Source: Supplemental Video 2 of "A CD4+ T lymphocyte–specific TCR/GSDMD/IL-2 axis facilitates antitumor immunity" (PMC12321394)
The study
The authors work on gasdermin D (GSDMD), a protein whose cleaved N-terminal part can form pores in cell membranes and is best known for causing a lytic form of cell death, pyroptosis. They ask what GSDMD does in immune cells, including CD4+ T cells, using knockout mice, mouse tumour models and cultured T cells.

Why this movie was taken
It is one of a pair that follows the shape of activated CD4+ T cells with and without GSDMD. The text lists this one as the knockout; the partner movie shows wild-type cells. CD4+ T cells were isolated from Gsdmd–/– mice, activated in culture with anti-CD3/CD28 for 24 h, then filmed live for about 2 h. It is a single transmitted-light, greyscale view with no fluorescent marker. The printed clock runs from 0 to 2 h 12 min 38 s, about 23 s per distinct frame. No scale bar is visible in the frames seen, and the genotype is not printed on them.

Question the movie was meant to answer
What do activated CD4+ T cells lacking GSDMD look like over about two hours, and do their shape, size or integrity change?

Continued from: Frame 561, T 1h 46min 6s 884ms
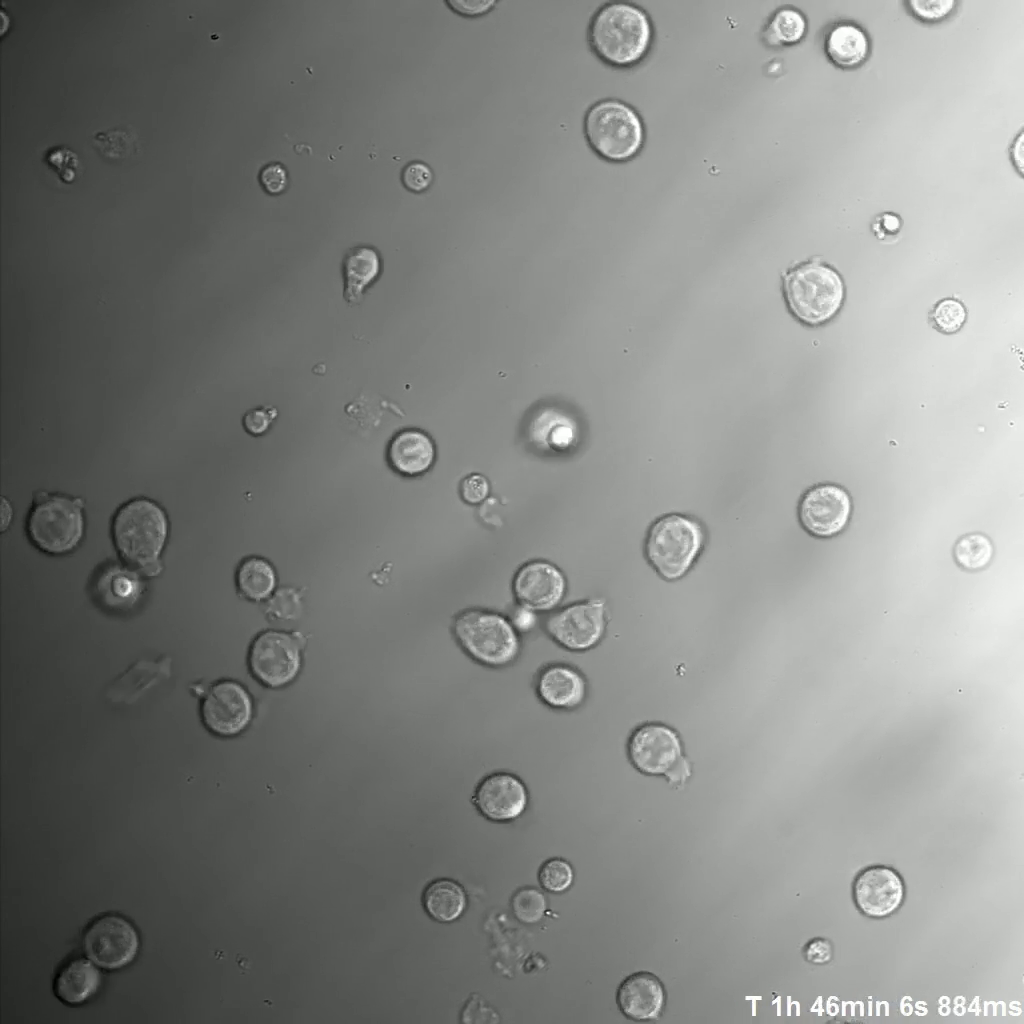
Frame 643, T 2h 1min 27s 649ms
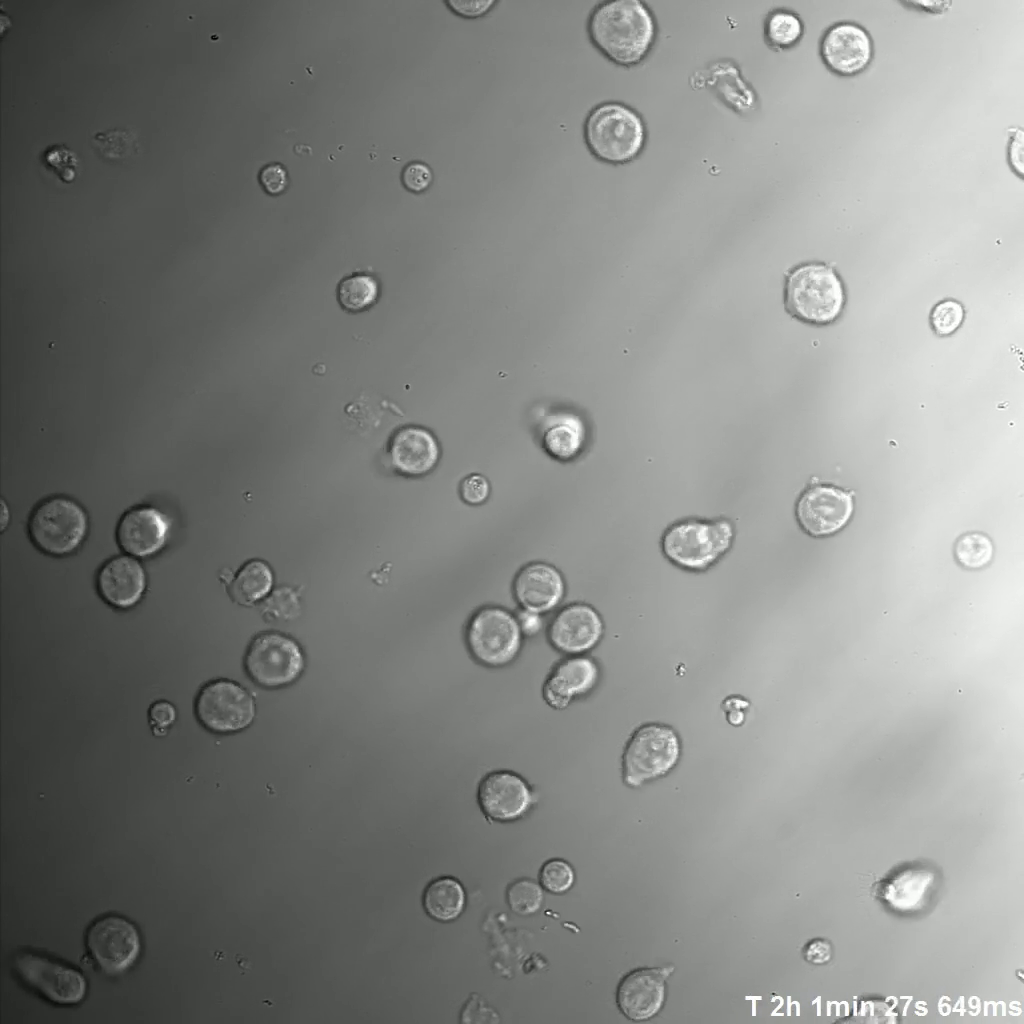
The GSDMD-lacking cells settle another open fate. The bright, compact lower member of the left-hand pair stays that way for about seven minutes, then is sharp, round and textured by 1 h 56 min and remains so, so reversible contraction with lifting is more likely than death. The lower-right blast turns bright and blurred again within about a minute. Its body then leans off a small sharp foot from which fine spikes spread over the surface, resembling the retraction fibres that adherent cells leave as they pull away; it recovered earlier, but its fate is again open.

The cluster's outer blasts lose their taper and round up while keeping their small central cell, so those tapers were transient and need not mean lasting anchorage. Its top blast shows a band-like texture again but still no daughters, which makes a metaphase plate unlikely.

The upper-left small cell leans off its thin base again and again, for up to about three and a half minutes at a time, rounding up in between. The base often recurs on the same side, which probably marks a lasting contact site rather than a stable uropod. At lower left, two touching blasts separate and one elongates, implying loose contact. No followed blast visibly bursts; the lobed bodies and folded debris drift through already misshapen.

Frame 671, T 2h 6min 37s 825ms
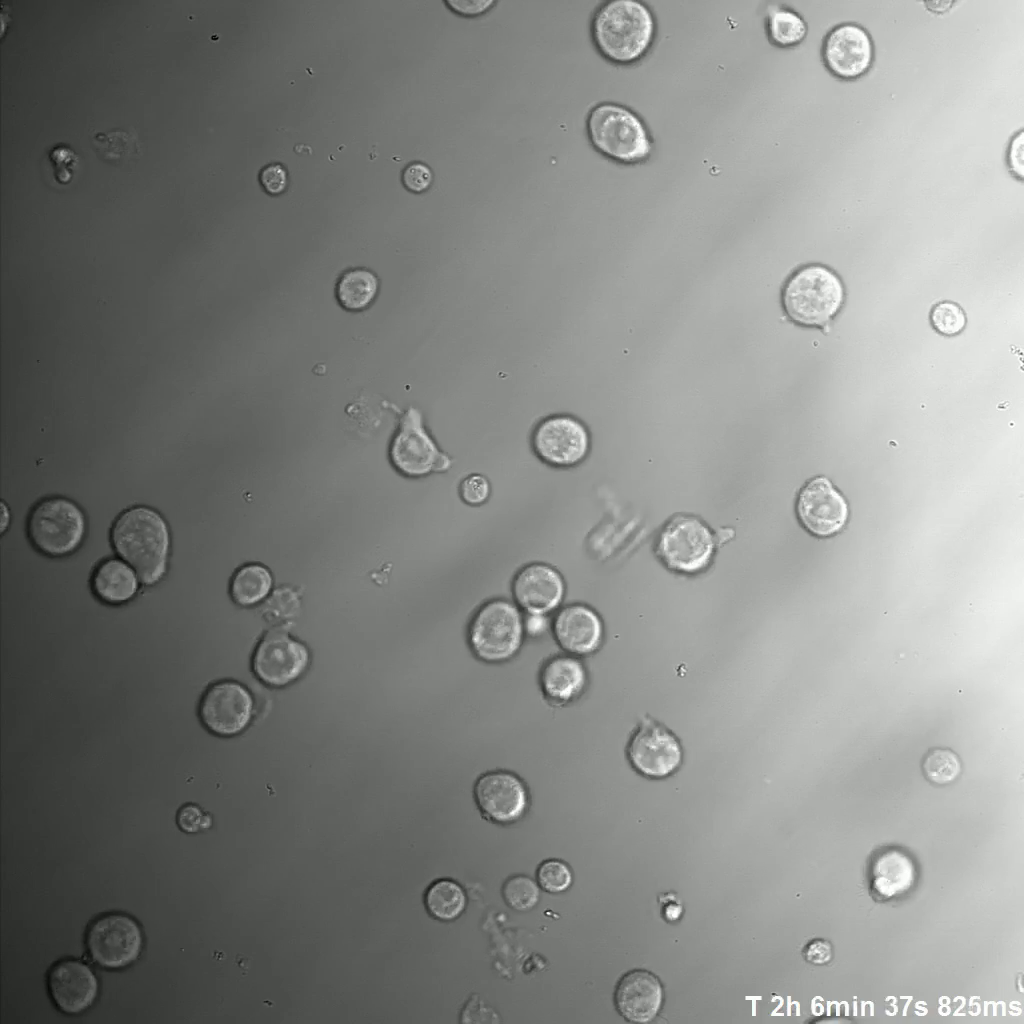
The GSDMD-lacking cells settle one of the longest-open fates in favour of survival. The blast above the central cluster, mostly blurred since about 1 h 15 min, becomes sharp, round and textured by 2 h 4 min and stays so, making prolonged lifting onto its small foot a better reading than death. The upper member of the left-hand pair goes from compact with a bright edge to a broad oval within a minute, then extends along its partner. Spreading or unrolling back into focus fits better than lysis, since its border stays continuous, though some swelling can't be excluded.

A blast left of centre, nearly round for about three minutes, draws out two points within 70 seconds, so quiet cells remain able to protrude. The lower-right blast repeatedly leans away from its spiky foot, which looks like a tail when stretched, then rounds with partial texture; it is probably alive and tethered. At lower left, the elongated blast rounds up beside its neighbour, again suggesting loose contact. No followed blast visibly bursts.

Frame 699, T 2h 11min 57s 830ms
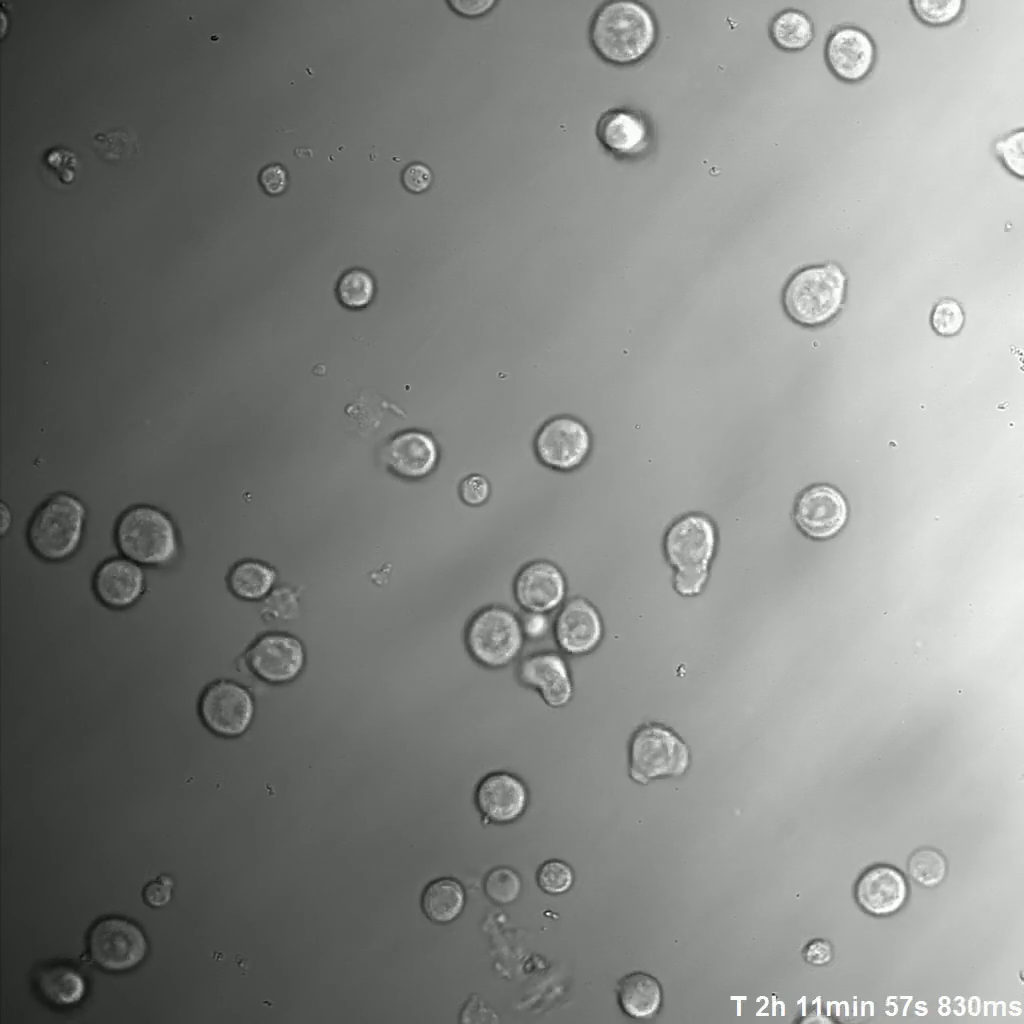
The GSDMD-lacking blasts near the end of the movie still contracting and protruding, and none followed visibly bursts. The lower-right blast, bright and lobed until about 2 h 10 min, is sharp, round and textured within a minute and stays so, again favouring reversible contraction with lifting over death. The upper member of the left-hand pair draws in from a long oval to a compact shape, which weakens progressive swelling.

The blast left of centre clears both points within about 80 seconds. Right of centre, the blast withdraws one tail, then squeezes out a necked lobe, while its lower neighbour goes from two-sided ruffles to waisted to nearly round in 90 seconds, as shifting actin assembly and cortical tension would produce.

One upper blast and the lower member of the lower-left pair end bright and blurred, so their fates stay open. The cluster's top blast never divides. Judging GSDMD's effect requires the wild-type partner movie.

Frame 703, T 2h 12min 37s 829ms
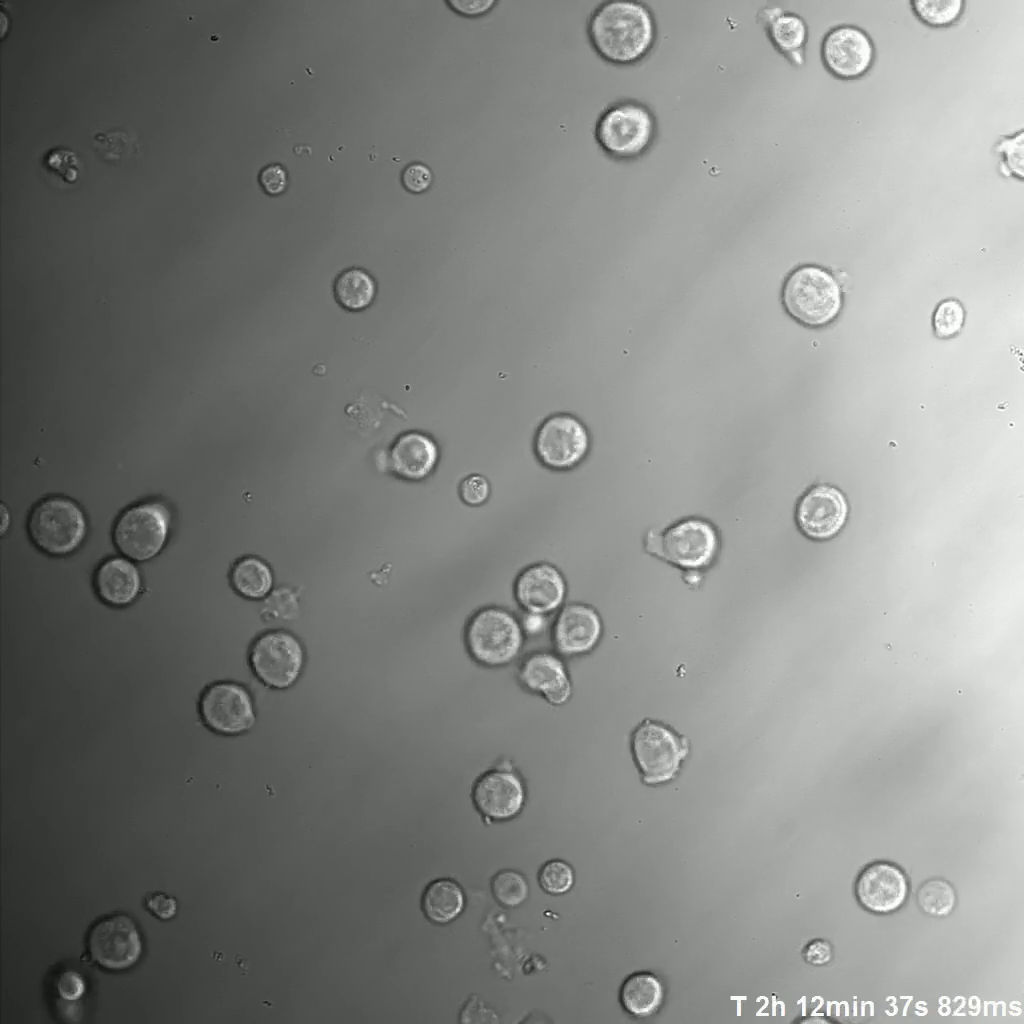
The GSDMD-lacking blasts end the movie still remodelling, and one of the two fates left open resolves: the bright, blurred upper blast becomes sharp, oval and textured within 40 seconds, so contraction with lifting fits better than death. The lower member of the lower-left pair ends compact and blurred, its fate unproven.

Right of centre, the blast shrinks its necked lobe to a small bead and throws out a new protrusion from another side within 20 seconds, probably as actin assembly restarts where cortical tension is weaker. The upper-right blast clears its ruffle, leaving only a faint fringe, without obvious swelling. A small cell near the top turns from round to two-pointed, so small cells can also reshape quickly, though touching debris may add to one end.

Over these two hours, no followed blast visibly burst or divided. Cells lacking GSDMD thus largely kept their integrity while changing shape, but small leaks would be invisible, and GSDMD's contribution needs the wild-type comparison.

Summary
T cells stimulated through CD3 and CD28 generally grow into large blasts with an active actin cortex. Here the blasts, said to lack GSDMD, kept remodelling throughout. From the first 5 min they pushed out lobes, ruffles and points within tens of seconds, then rounded up. Actin assembly probably drives the outward phase and actomyosin contraction the return. Neighbours cycled out of step, with no correlation in elongation above chance, and active edges usually moved around the cell, so most blasts stayed nearly in place without a lasting front.

Several cells passed through bright, blurred phases and later became sharp, round and textured: the lower-right cell at about 1 h 8 min, 1 h 38 min and 2 h 11 min, the lower left-hand cell by 1 h 56 min, and the blast above the cluster by 2 h 4 min. In many of these phases a small foot stayed sharp while the blurred body swung about it, so the cells had probably lifted onto a narrow contact rather than begun to die. Small cells also reshaped, some while drifting passively on one shared heading. No followed blast visibly burst or divided by 2 h 12 min. One lower-left cell ended compact and blurred, but it had recovered from similar phases before.

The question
The movie partly answers the question. Activated T cells labelled as GSDMD-deficient change shape vigorously and reversibly, while followed blasts show no sustained swelling or visible lysis. In their rounded phases nine isolated blasts were only about 1 to 4% wider in the last 20 min than in the first, no more than slow growth or a focus shift could give. The 19 and 51 min frames show necked, pointed and waisted forms, and the 1 h 46 min and final frames show blurred cells recovered. Footprint is not volume, however, and transmitted light cannot reveal small pores or leaks; cells leaving the view are unknown. The wild-type partner movie, measured the same way, gave a similar median elongation (1.10 in both) and a similar share of time elongated (about 17% in both; 15 blasts against nine). So these outlines show no clear effect of GSDMD loss on shape change, but that is one field each, and lysis was not scored in the partner. A blinded, replicated comparison with a viability dye is needed.

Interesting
1. Protrusions usually switch sides instead of establishing a front, and in most blasts measured the elongated shape is largely forgotten within about a minute. Blasts may lack traction or a polarity cue. The switching is clear; its cause is uncertain. Film F-actin and myosin reporters on ICAM-1 with or without chemokine, in both genotypes.

2. Bright, blurred phases can last many minutes, at least 67 at lower right and about 49 in the blast above the cluster, yet reverse. The cell pivots on a small in-focus foot, at lower right with fine radiating spikes like retraction fibres, a tethered state that snapshots could mistake for dying. Survival and lifting are both well supported; why cells stand up is not known. Combine z-stacks with a membrane-impermeant dye and annexin V, and test myosin inhibition and integrin blockade.

3. A small cell that touched the cluster's left blast from the start travelled around its edge, roughly against the drift, and stayed among three blasts from about 11 min to the end while others drifted past. Adhesion to its neighbours is plausible, but it could be trapped or dying. Other small cells stopped and let go again within minutes, so retention varies. Label lineage, viability and LFA-1, then apply gentle flow or block LFA-1, comparing retention with chance encounters.

